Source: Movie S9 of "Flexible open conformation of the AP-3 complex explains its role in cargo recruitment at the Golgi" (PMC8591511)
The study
The authors purify the yeast adapter complex AP-3, which takes part in sorting membrane proteins (cargo) at the Golgi, and study its structure and its binding to artificial membranes.

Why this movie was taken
It is the with-AP-3 half of a pair; the partner movie (S8) shows the same kind of membrane without AP-3. There are no cells. The sample is a flat, polymer-supported lipid bilayer with a Golgi-like lipid mix, carrying the yeast SNARE protein Vam3, an AP-3 cargo. Vam3 is labelled with the dye Atto 647N and seen as light spots on black by single-molecule TIRF microscopy. The added AP-3 is unlabelled and so not visible; Arf1 and Sec7 were left out. Red lines are computed trajectories of Vam3 drawn over the image, not a second fluorescent label. Single panel; no clock or scale bar is visible in the two frames checked, and the frame interval is not stated. The file is labelled S9, but the paper's figure references for the pair are inconsistent.

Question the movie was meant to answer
How do Vam3 molecules move in the membrane when AP-3 is present, compared with when it is absent?

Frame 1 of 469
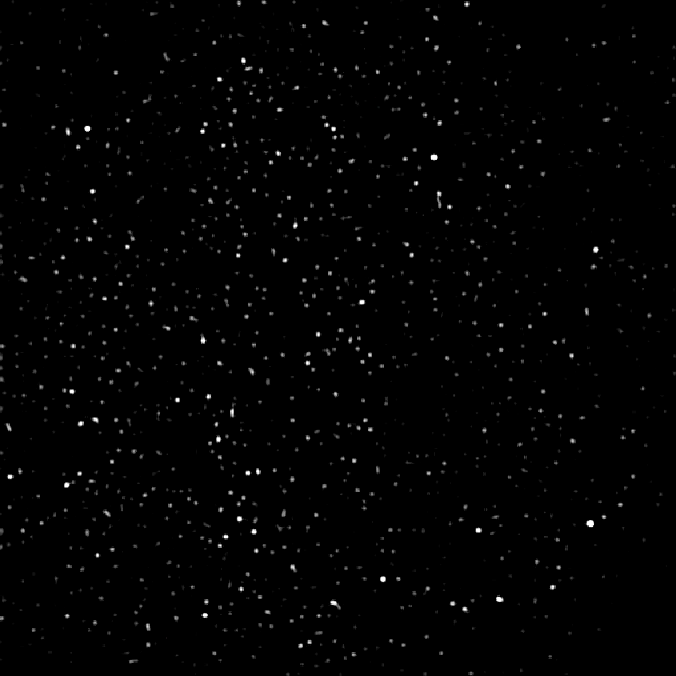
Vam3 is a yeast vacuolar SNARE with a single transmembrane anchor at its C-terminus. In the cell, the four-subunit AP-3 complex recognises an acidic dileucine signal in Vam3's cytosolic part and packs it into Golgi carriers that go straight to the vacuole. Arf1-GTP, loaded by exchange factors such as Sec7, normally helps bring AP-3 to the membrane. Here both are absent, so any hold AP-3 has on Vam3 must come from the cargo and the Golgi-like lipids. A free Vam3 should wander by thermal diffusion. Binding the large adaptor, which can also grip lipids, could slow it, and AP-3 linking several cargoes could slow it more or stop it.

At the start, Vam3 is spread through the bilayer as roughly 800 separate spots, sparse enough to follow individually, with no large patches. Most are dim, as expected for single molecules; the few much brighter ones may be several Vam3 molecules together, or aggregates. Some spots are elongated, either because a molecule moved during the exposure or because close neighbours blur together; one frame cannot say which. The thinner, dimmer population along one side may reflect uneven illumination rather than less Vam3. No trajectories are drawn yet, and one frame cannot show which Vam3 molecules have AP-3 bound.

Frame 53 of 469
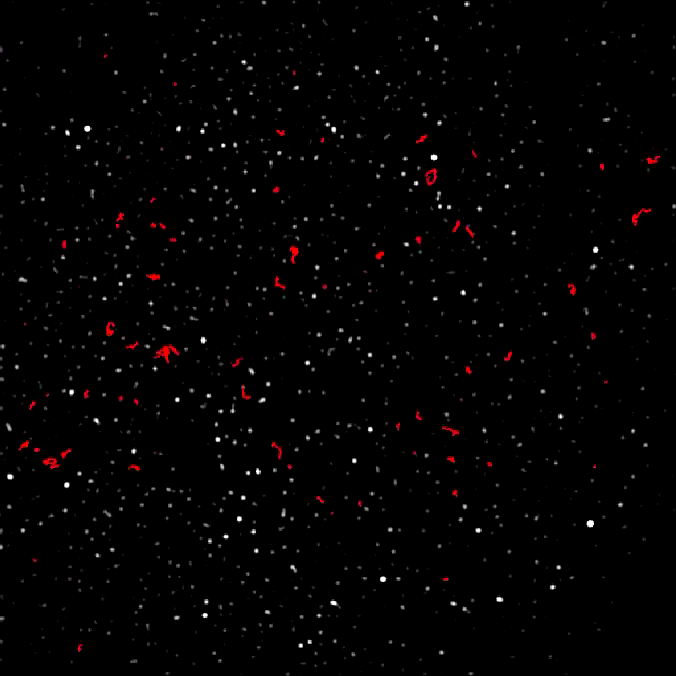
Vam3 now shows two kinds of behaviour: a small tracked minority wanders over short distances, while most molecules stay put. Only about 60 paths are drawn among some 800 spots. Of the untracked spots, about four in five are still in place ten frames later and about two thirds after fifty. The drawn paths turn back on themselves with no shared direction, as thermal diffusion predicts, and there is no sign of flow. Some molecules stretch out a little, but others fold their paths into tight knots; one near the centre stays in the same small area from about frame 18 to 53. Most of the brightest spots have not moved at all, and several elongated spots keep their place and shape, so those are probably close neighbours or stuck aggregates.

Slow or confined Vam3 would fit AP-3 holding cargo without Arf1, but sticking to the polymer support would look the same. In the AP-3-free partner movie a similar share of untracked spots is fixed, so this stationary population needs no AP-3. The tracked Vam3 there, however, already draws much longer, more open paths by frame 53. Track numbers do not give a mobile fraction, because the tracking may filter spots. Fixed spots also vanish, probably by bleaching.

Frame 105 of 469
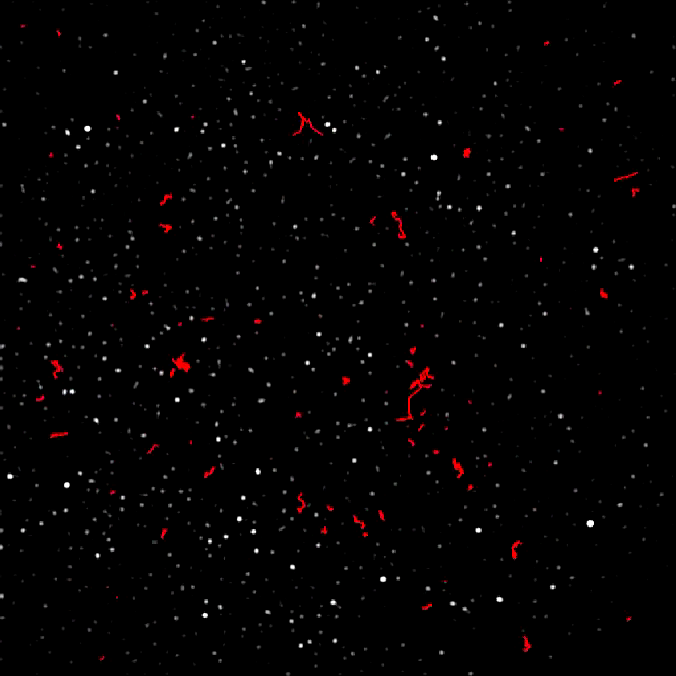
Mobile Vam3 meets slow Vam3 in this interval, and the meetings can imitate capture. Right of centre, one path takes long, nearly straight steps by frame 96 and ends at a tight knot. That knot was already there as a dot at 79 and a small hook by 84, so a second, locally moving molecule was in place before the straight path arrived. Lower in the field, another path goes from open steps at 74 to 80 to crowded steps by 84, again beside a compact patch that was already present. The patch ends at 97 and the open path at 98, so these too are separate molecules. The open path does crowd its own steps after 84, which would fit brief capture by AP-3, but also a membrane defect, a contact with the polymer beneath, or a chance fold in a random walk.

To the left, a different kind of path stays in one small area from about 79 to 105, so confinement can last tens of frames. Most paths end sooner, through bleaching or lost tracking, so their disappearance does not show AP-3 letting go. The brightest spots remain fixed, while the dim population thins, probably mostly by bleaching.

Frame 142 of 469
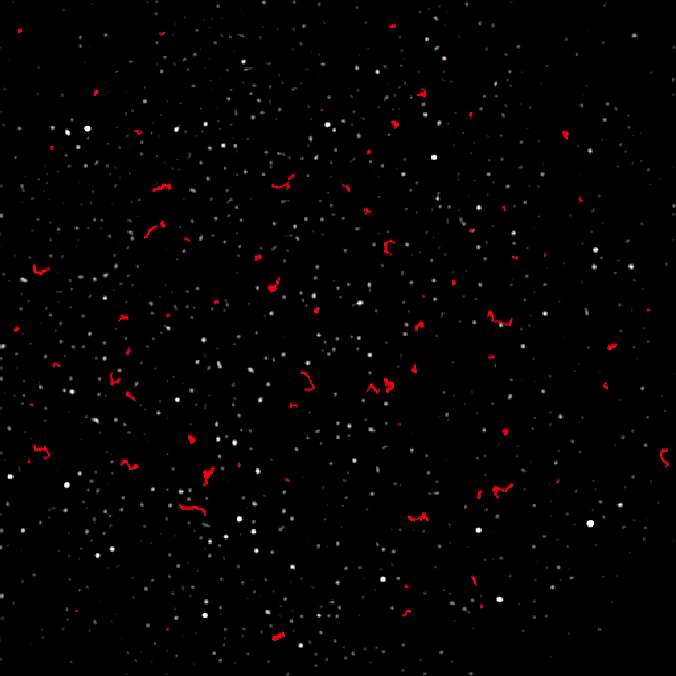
Vam3 stays confined in several places for most of this interval, which would fit a lasting hold on the cargo rather than a brief pause. Two molecules to the lower left of centre keep to their own small areas from 105 to 142, one path thickening from a dot into a compact knot. A third, nearer the centre, does so from about 117. Others still move freely: a neighbouring path is stretched out by 130, so nearby membrane is not frozen. AP-3 gripping single Vam3 molecules could cause this patchiness, but so could local contacts between Vam3 and the support.

The knot right of centre outlasts the straight path that ran into it: the straight path has gone by 111, while the knot remains until about 117. That Vam3 therefore stayed local for roughly 40 frames on its own account.

The long-confined path on the left ends between 111 and 117, without showing whether its Vam3 escaped, bleached or lost tracking. The brightest spots stay fixed.

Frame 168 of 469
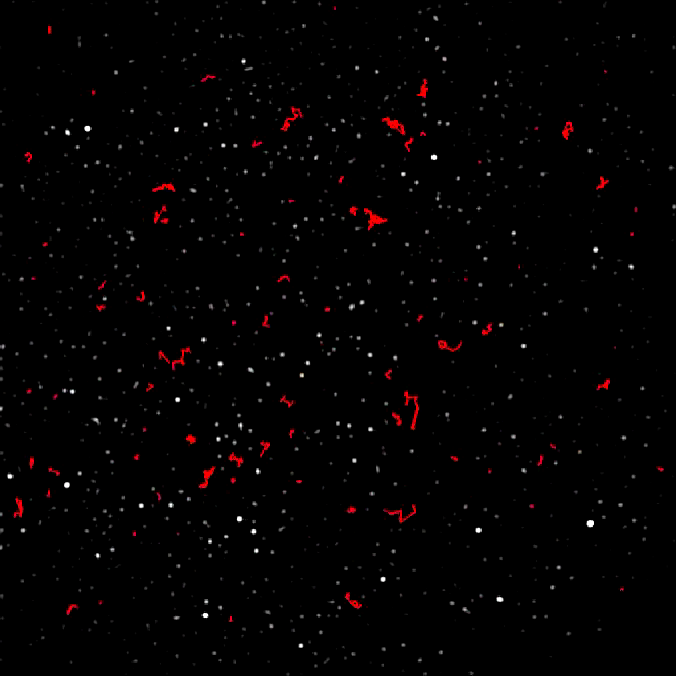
Several slow Vam3 molecules now look like slow wanderers rather than anchored ones. Above centre, one path that was a compact knot until 146 extends to one side by 151 and keeps to the larger area through 168. Just below it, another grows from a dot at 142 into a dense, branched patch by 168, crossing the same ground repeatedly. Permanent sticking to the polymer would not allow this spread. A slowly diffusing Vam3-AP-3 complex would, but so could repeated brief contacts with the support, or small Vam3 clusters.

Tighter confinement persists too: of the two long-confined paths lower left of centre, one is still a compact knot at 168 and the other remains local, about 60 frames on. The third ends between 146 and 151. Meanwhile, other Vam3 molecules move fast: a long straight path appears right of centre between 159 and 164. Because fast molecules are easily lost by tracking, long-lived paths are biased toward slow Vam3.

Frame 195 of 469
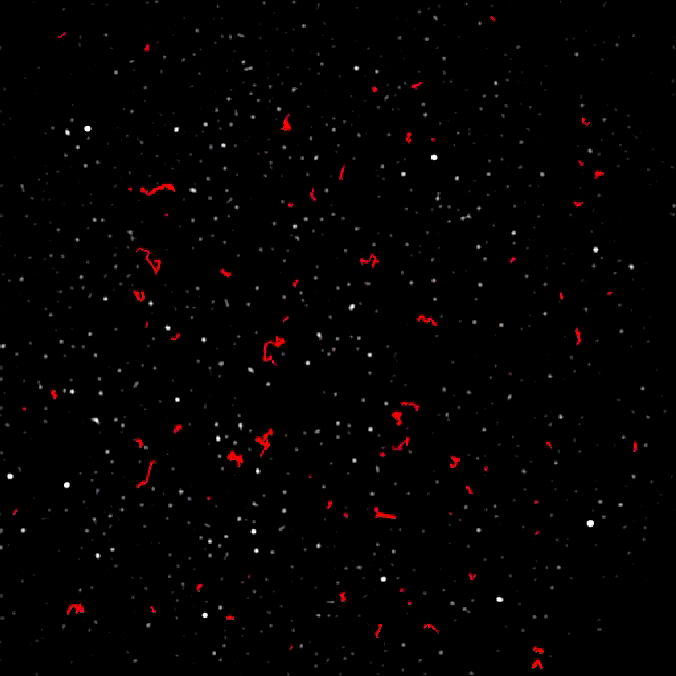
Vam3 can stay slow without being permanently pinned. Of two neighbouring molecules lower left of centre, one fills its small area into a dense patch between 168 and 195, while the other works outward along a branching path. At upper left, another stays within a short arc until about 186, then creeps further along the membrane by 195. Such slow spreading fits Vam3 carrying AP-3, though small clusters or brief support contacts could produce it.

Near the centre, a path is a compact knot at 186, adds a long, straight leg by 191 and still has both at 195. This may be Vam3 escaping a hold, but a tracker jump or overlapping paths remain possible.

The older confined paths end, one by 173 and the other between 191 and 195, without showing release. A few fixed bright spots dim without vanishing, suggesting several dyes bleaching within immobile Vam3 clusters.

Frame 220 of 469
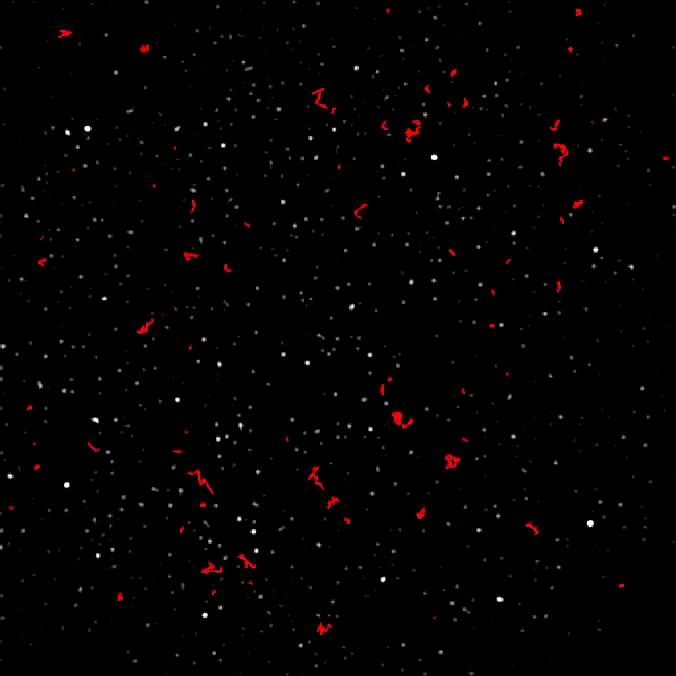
Vam3 continues to move on very different scales in the same bilayer. Right of centre, one molecule holds a compact knot from 195 to 220, and another nearby turns a small hook into a looped patch by retracing the same ground. Left of centre, a third starts around 203, crowds its steps together, then creeps into a short streak by 220. In contrast, near the centre a Vam3 path goes from a dash to two long, straight steps between 195 and 199, then is lost by 203.

Drag from bound AP-3 could explain the slow molecules and its absence the fast ones, but support contacts or small clusters could too. The hook now touching the compact knot probably belongs to a second path that arrived beside it around 203, so it is not evidence of escape.

The dense patch lower left of centre lasts until 216 and its branching neighbour until 199; the possible escape path near the centre ends by 199. None shows clear release.

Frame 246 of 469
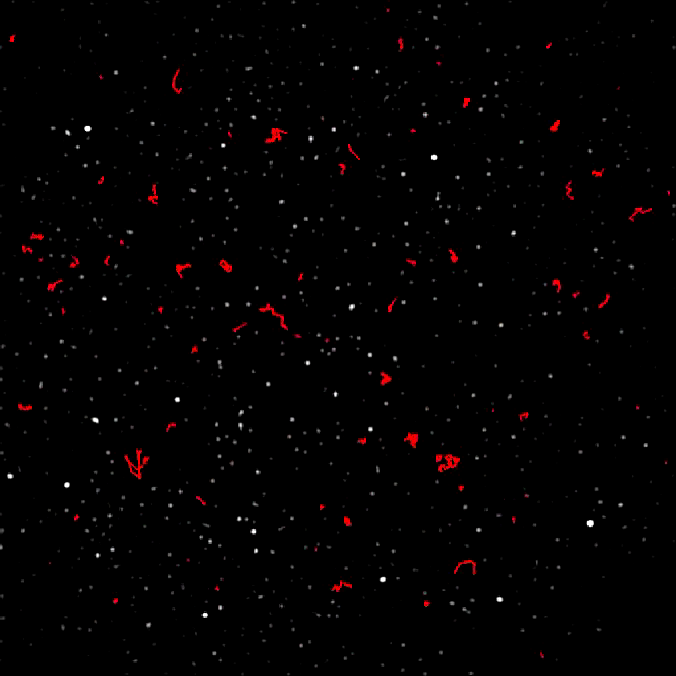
Individual Vam3 molecules again keep to small areas for the whole interval, although neighbouring membrane allows faster movement. Left of centre, one molecule only widens its path from a dot to a tiny loop between 220 and 246, and two at upper right stay similarly local. The looped patch right of centre also persists, creeping a little sideways, so its Vam3 is slow but not pinned. In contrast, a Vam3 near the centre goes from a dash to a long straight leg between 229 and 233, then is lost by 237.

One fixed spot near the centre becomes roughly three to five times brighter in a single frame, from 220 to 221, and stays bright. Steady recruitment of Vam3 by AP-3 should build up gradually, so this is more likely a multi-dye particle or cluster arriving, or dyes switching back on.

One path left of centre stays short until about 242, then stretches into a long staircase by 246. This could be Vam3 leaving AP-3 or a support contact, but ordinary random-walk variation or a tracker switch could produce it too. At lower left, another opens into several long arms by 237, then gains little by 246.

The compact knot right of centre vanishes by 224 while its attached hook remains, supporting the view that they were separate molecules.

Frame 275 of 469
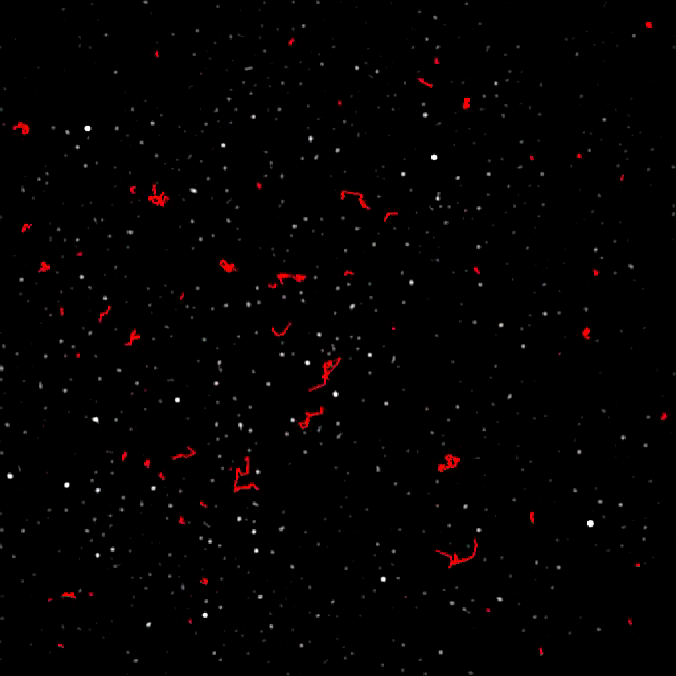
Vam3 still ranges from nearly confined to freely wandering. Left of centre, one molecule has thickened its tiny loop only slightly, so it has stayed local for about 55 frames. The looped patch right of centre also persists, and at upper left a small path fills in to a branched patch by 275. This slow retracing would fit extra drag from AP-3, though support contacts could do the same. In contrast, lower left of centre, one Vam3 goes from a short line at 261 to a long, angular path by 275.

Above centre, a straight path curls into a knot at its end by 251, then crowds there until 270. This may be Vam3 slowing as AP-3 binds, but a second path or chance folding could look alike. Near the centre, a compact knot gains long legs on both sides between 265 and 275. A separate dash beside it at 265 suggests another Vam3 crossing, not escape.

The staircase noted at 246 reaches a neighbouring dash by 251, which makes a tracker switch or overlap likelier there than release.

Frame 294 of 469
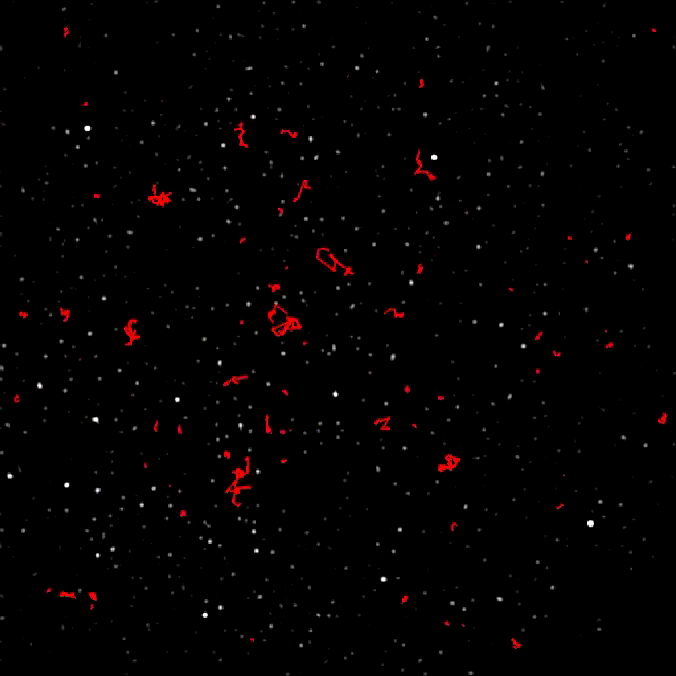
Slow Vam3 continues to explore small areas of membrane instead of freezing. At upper left, one molecule only thickens its branched patch. The looped patch right of centre is still local nearly 130 frames after it began as a small hook. Farther left, another creeps along a short, curved strip. This persistence would fit the drag of a lasting Vam3-AP-3 complex, though clusters or support contacts remain possible.

Above and right of centre, a path stays a tiny knot to 283, adds a long straight leg in the single step to 284, then doubles back into an open loop by 294. That would fit Vam3 breaking free of AP-3 or the support, but one step this much longer than most could equally be a tracker switch to a neighbour. Lower left of centre, the angular wanderer from 275 now crowds over its own ground, perhaps slowing, perhaps by chance.

Near the centre, the legged knot vanishes by 285 while a side branch survives, so overlap is more likely than escape. The tiny loop left of centre ends by 288 without showing release.

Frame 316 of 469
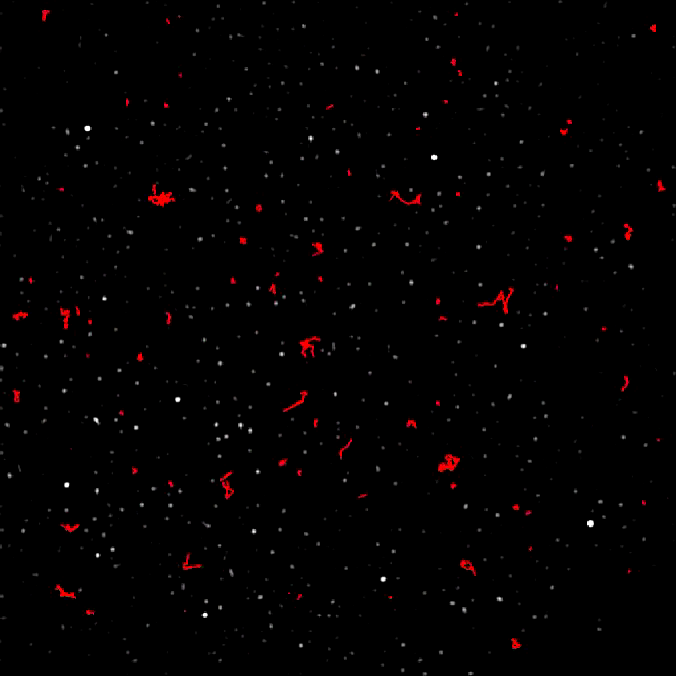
Vam3 still shows very slow wandering beside fast diffusion. The upper-left patch widens only slightly and the looped patch right of centre hardly changes, so that Vam3 has stayed local for roughly 150 frames since its path began. This persistence may reflect a lasting load of AP-3, but clusters or support contacts remain possible.

Near the centre, one Vam3 stays almost in place from 294 to 310, then a group of arms appears around its patch by 312 to 316. A small separate path turns up right beside the patch at 310 and reaches it by 312, so at least one arm probably belongs to a second molecule. The remaining spread could be Vam3 loosening from AP-3 or the support, or chance steps. Just below, another goes from a small hook at 312 to a long straight leg by 316, as lightly loaded Vam3 might.

The curved strip and open loop end by 298, and the crowded lower-left wanderer by 305, none showing its fate. A bright fixed spot near the centre falls to about a third of its signal from 312 to 313 without vanishing. That suggests several dyes together, though from the drop alone bleaching cannot be told from blinking.

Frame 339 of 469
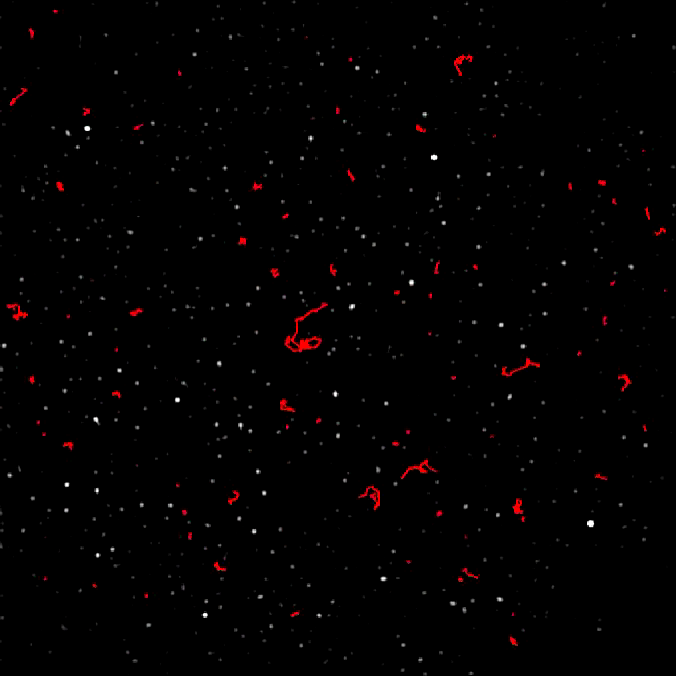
Vam3 near the centre, which had begun to spread by 316, seems to travel well away from its old patch. Its path makes a small loop by 320, then leaves by one side and climbs in a long leg through 331. This stepwise exit would fit Vam3 loosening from AP-3 or the support. However, between 335 and 339 the far end lengthens while a new hook grows beside the patch. One molecule cannot extend both ends, so at least two Vam3 molecules overlap here and the escape reading is weaker.

Just below, the fast molecule lengthens its leg until 324, then crowds its steps at the leading end by 327 before being lost by 331. A brief hold or chance could do this. Above and left of centre, another Vam3 stays within a tiny dot throughout.

The looped patch right of centre ends by 320, after roughly 150 frames, and the upper-left patch by 335. Neither widens beforehand, so bleaching or lost tracking is as likely as release. The bright fixed spot near the centre that dimmed at 313 regains its full signal at 320, so that dimming was blinking, or a bright particle leaving and returning, not bleaching.

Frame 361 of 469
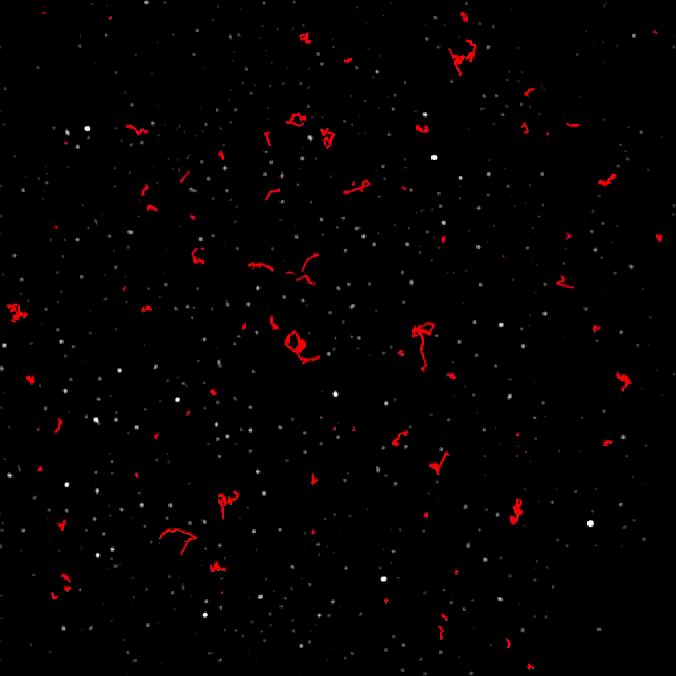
Vam3 near the centre was indeed two overlapping molecules: the long-legged path disappears by 343, while the newer hook survives and closes into a ring by 346 to 350. This surviving molecule then crowds its steps on one side of the ring until about 357 and moves off in a short tail by 361. That would fit a brief hold by AP-3 or the support, or simply a chance return.

Right of centre, another Vam3 stays in a small branched patch from 343 to 354, then draws out a long leg by 361. The leg grows progressively with no visible path meeting it, so release is plausible, though a tracker switch remains possible. Lower left of centre, a faster molecule traces a long arc by 357.

At the far left, one Vam3 only fills in its branched patch, and a knot at lower right creeps slightly, so slow, unpinned motion persists alongside fast diffusion.

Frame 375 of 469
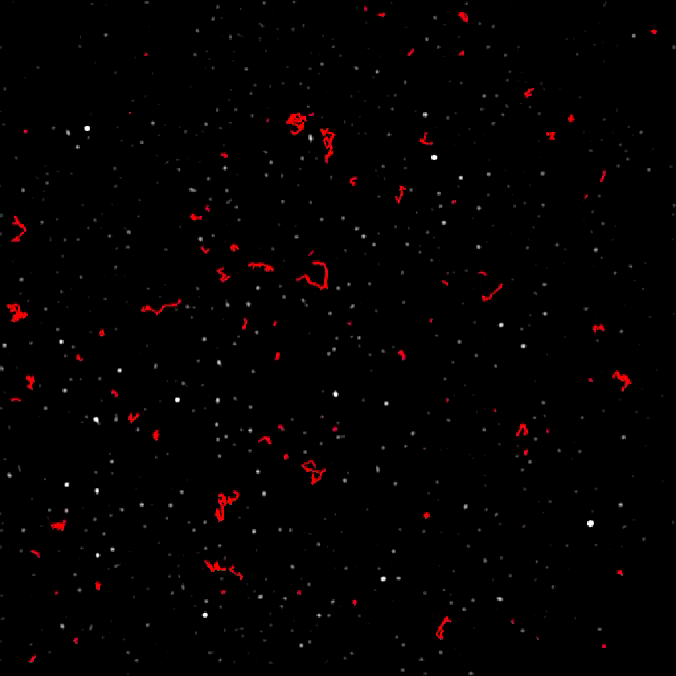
Vam3 again shows slow local wandering beside fast diffusion. Above and left of centre, one molecule fills its small ring into a dense patch by 375, and its neighbour creeps downward. The far-left patch hardly changes. Vam3 carrying AP-3 could retrace ground this way, though small clusters or support contacts could too.

The release candidate right of centre gains little after 361: its leg stays the same length, then thickens toward the far end by 370 before being lost by 373. If this is one molecule, it left its patch but slowed or doubled back, so it did not become lastingly fast. Rebinding or chance could explain that.

Just above centre, Vam3 paths cross by 363 to 366. One arc then disappears by 370, while another path makes a long turn and curls back by 375, so this tangle was not one molecule being held.

The ring near the centre and the lower-left arc also end between 370 and 373, without showing release.

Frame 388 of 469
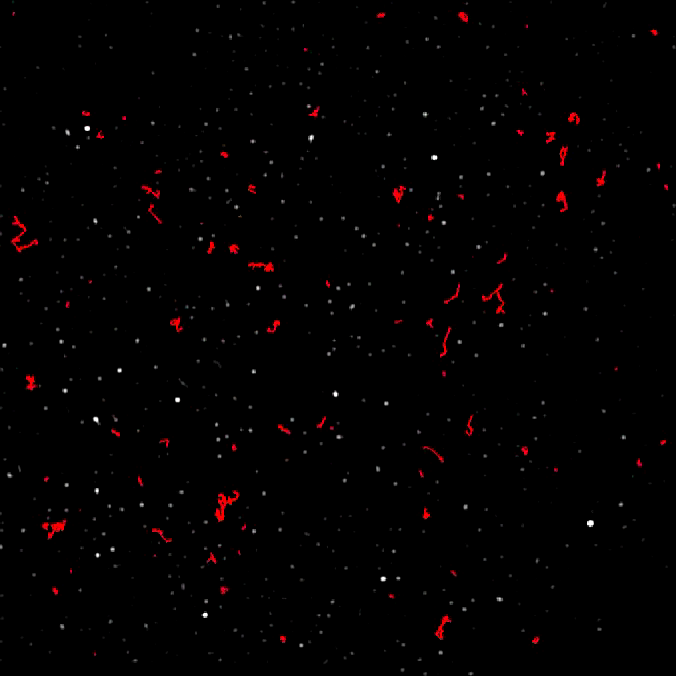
Vam3 still moves both slowly and fast, and one molecule left of centre gives a clean view of local confinement. Having made a short, straight run by 375, it adds almost nothing to the thin part and crowds its steps at the leading end into a knot by 388. No visible path joins it, so AP-3 binding could explain the slowing, as could a support contact or chance. Above centre, another Vam3 fills a small V into a dense patch, while one at lower left spreads slowly sideways. Right of centre, other molecules draw out longer legs by 388, so that membrane remains fluid.

Nearby on the left, a compact zigzag gains a long leg by 379, but the leg reaches a neighbouring hook that disappears, making a tracker switch or overlap likelier than release.

The patch and creeping neighbour above and left of centre end by 379 and 381, and the far-left patch by 386, none showing its fate.

